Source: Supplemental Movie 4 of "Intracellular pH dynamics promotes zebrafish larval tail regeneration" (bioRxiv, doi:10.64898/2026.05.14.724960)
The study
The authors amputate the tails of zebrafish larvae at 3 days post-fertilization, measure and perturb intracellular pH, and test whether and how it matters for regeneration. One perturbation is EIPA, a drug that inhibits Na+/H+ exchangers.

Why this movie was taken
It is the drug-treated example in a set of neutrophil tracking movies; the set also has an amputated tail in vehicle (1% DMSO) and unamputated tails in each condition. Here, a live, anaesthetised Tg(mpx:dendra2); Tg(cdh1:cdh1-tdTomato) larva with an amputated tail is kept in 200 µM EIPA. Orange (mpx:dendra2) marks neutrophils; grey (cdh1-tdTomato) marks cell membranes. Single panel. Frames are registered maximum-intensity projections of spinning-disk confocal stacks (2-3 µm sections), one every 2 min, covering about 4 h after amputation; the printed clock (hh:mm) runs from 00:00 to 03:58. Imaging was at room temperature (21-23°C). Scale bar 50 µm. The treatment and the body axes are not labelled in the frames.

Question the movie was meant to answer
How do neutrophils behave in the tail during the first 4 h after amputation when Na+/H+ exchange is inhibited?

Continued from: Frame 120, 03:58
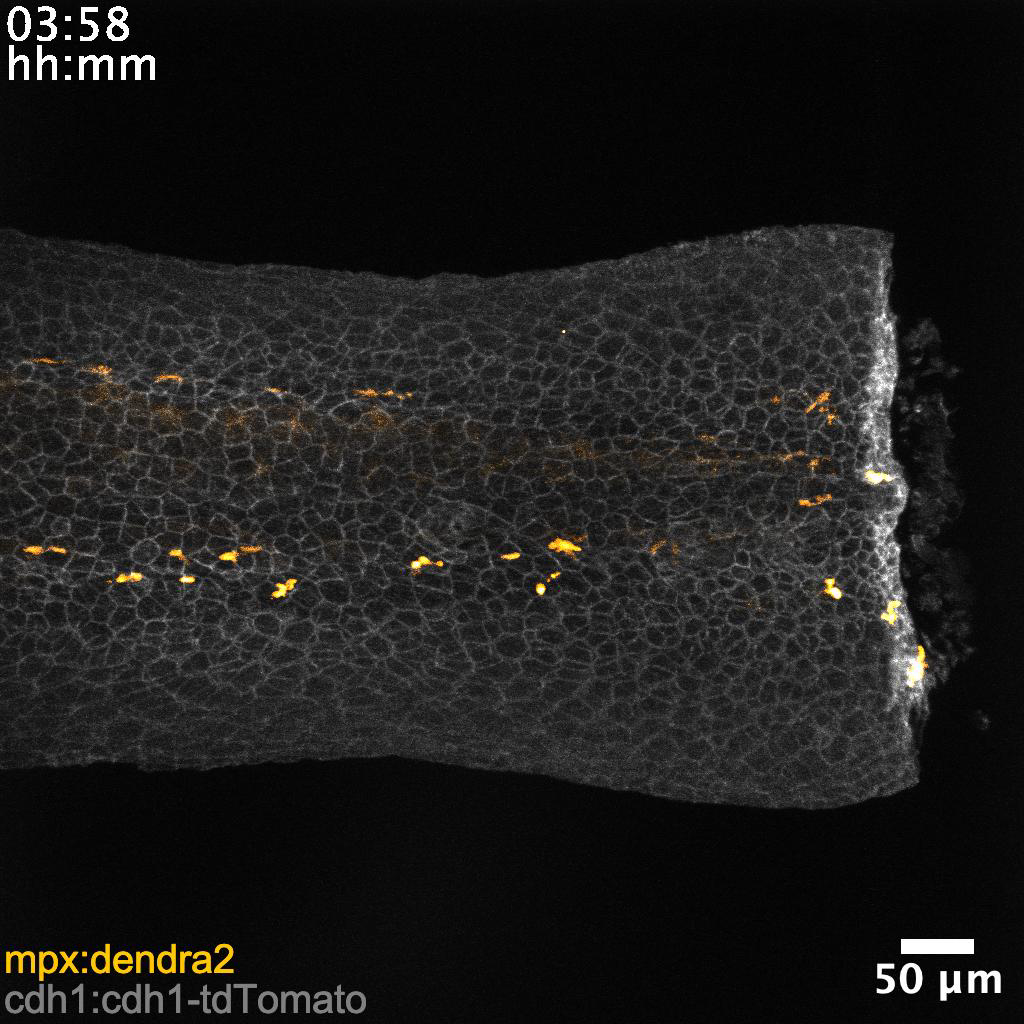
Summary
The damaged epithelium probably sets up attractive cues, and neutrophils crawl toward them by repeated protrusion and rear retraction. In this EIPA-treated larva some neutrophils move within 4 min, but early directions are mixed, and some crawling is also seen in the unamputated EIPA tail. By 00:20 several of the distal cluster advance, then stall about 120 µm from the cut. Recruits from proximal tissue make longer runs from 00:34, cross the ventral fin at roughly 14 µm/min, and reach the margin by 01:16. Two more leave the cluster from 01:46 and about 01:56, giving four at the margin by 02:30; a slow fifth is there by 03:00. They patrol, touch and turn back, and no visible addition follows to 03:58, while many others remain proximal. Meanwhile the epidermis draws the cut face in by roughly 25% by 00:20, probably through actomyosin contraction. Dark spaces among its rounded margin cells enlarge, shrink by 00:52 and largely close by 01:08. The cut face then reopens to near its starting length by 03:30, the Cdh1-dense rim thins, and from about 02:30 the mid-margin domes outward slightly at the body axis.

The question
With EIPA present, neutrophils in this tail polarize, crawl, reach the wound and mostly stay there. Recruitment is staggered: none at the margin at 00:52, four at 02:30, and five at or near it at 03:58. The vehicle-treated tail of the same set differs in two ways. Neutrophils sit within about 80 µm of its cut at the start and occupy its margin by 00:04, so the late first arrival here partly reflects where cells began. Its distal neutrophils also move more of the time (about three quarters of 2-min steps exceed 2 µm/min, against about half here) and are somewhat faster when moving. Slower migration fits work on human neutrophils, where NHE1 inhibition blocks the swelling that speeds migration [PMC10245588]. So the movie shows that directed recruitment survives EIPA and suggests that it is slowed. One larva per condition cannot prove it, and intracellular pH was not measured here.

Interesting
1. Margin swelling is transient and not specific to EIPA: the vehicle stump opens similar spaces by 00:14 and loses most of them by 00:52. Recovery of the stump does differ: by 01:08 the cut face is back to about 98% of its starting length in vehicle but only about 80% here, and the mid-margin dome, perhaps extruding notochord, appears later and stays smaller. EIPA might slow fluid clearance or tissue spreading, or the cuts may differ. More larvae, with notochord and extracellular-fluid labels, would test this.

2. Distal-cluster neutrophils stall about 120 µm from the cut while others overtake them through the ventral fin. Tissue barriers, an easier fin route or differing activation could explain this. The difference in behaviour is clear, its cause speculative; one stalled cell apparently arrives later. Photoconverting Dendra2 in each group, alongside matrix and vessel labels, would separate origin from route.

3. One rim neutrophil retreats to about 110 µm behind the cut, then returns by 03:58. It may sense a cue at that distance, or wander along a tissue track. The loop is fairly secure, guidance only tentative. Many vehicle and EIPA tracks, plus hydrogen peroxide or chemokine-receptor blockade, would test whether returns exceed chance.

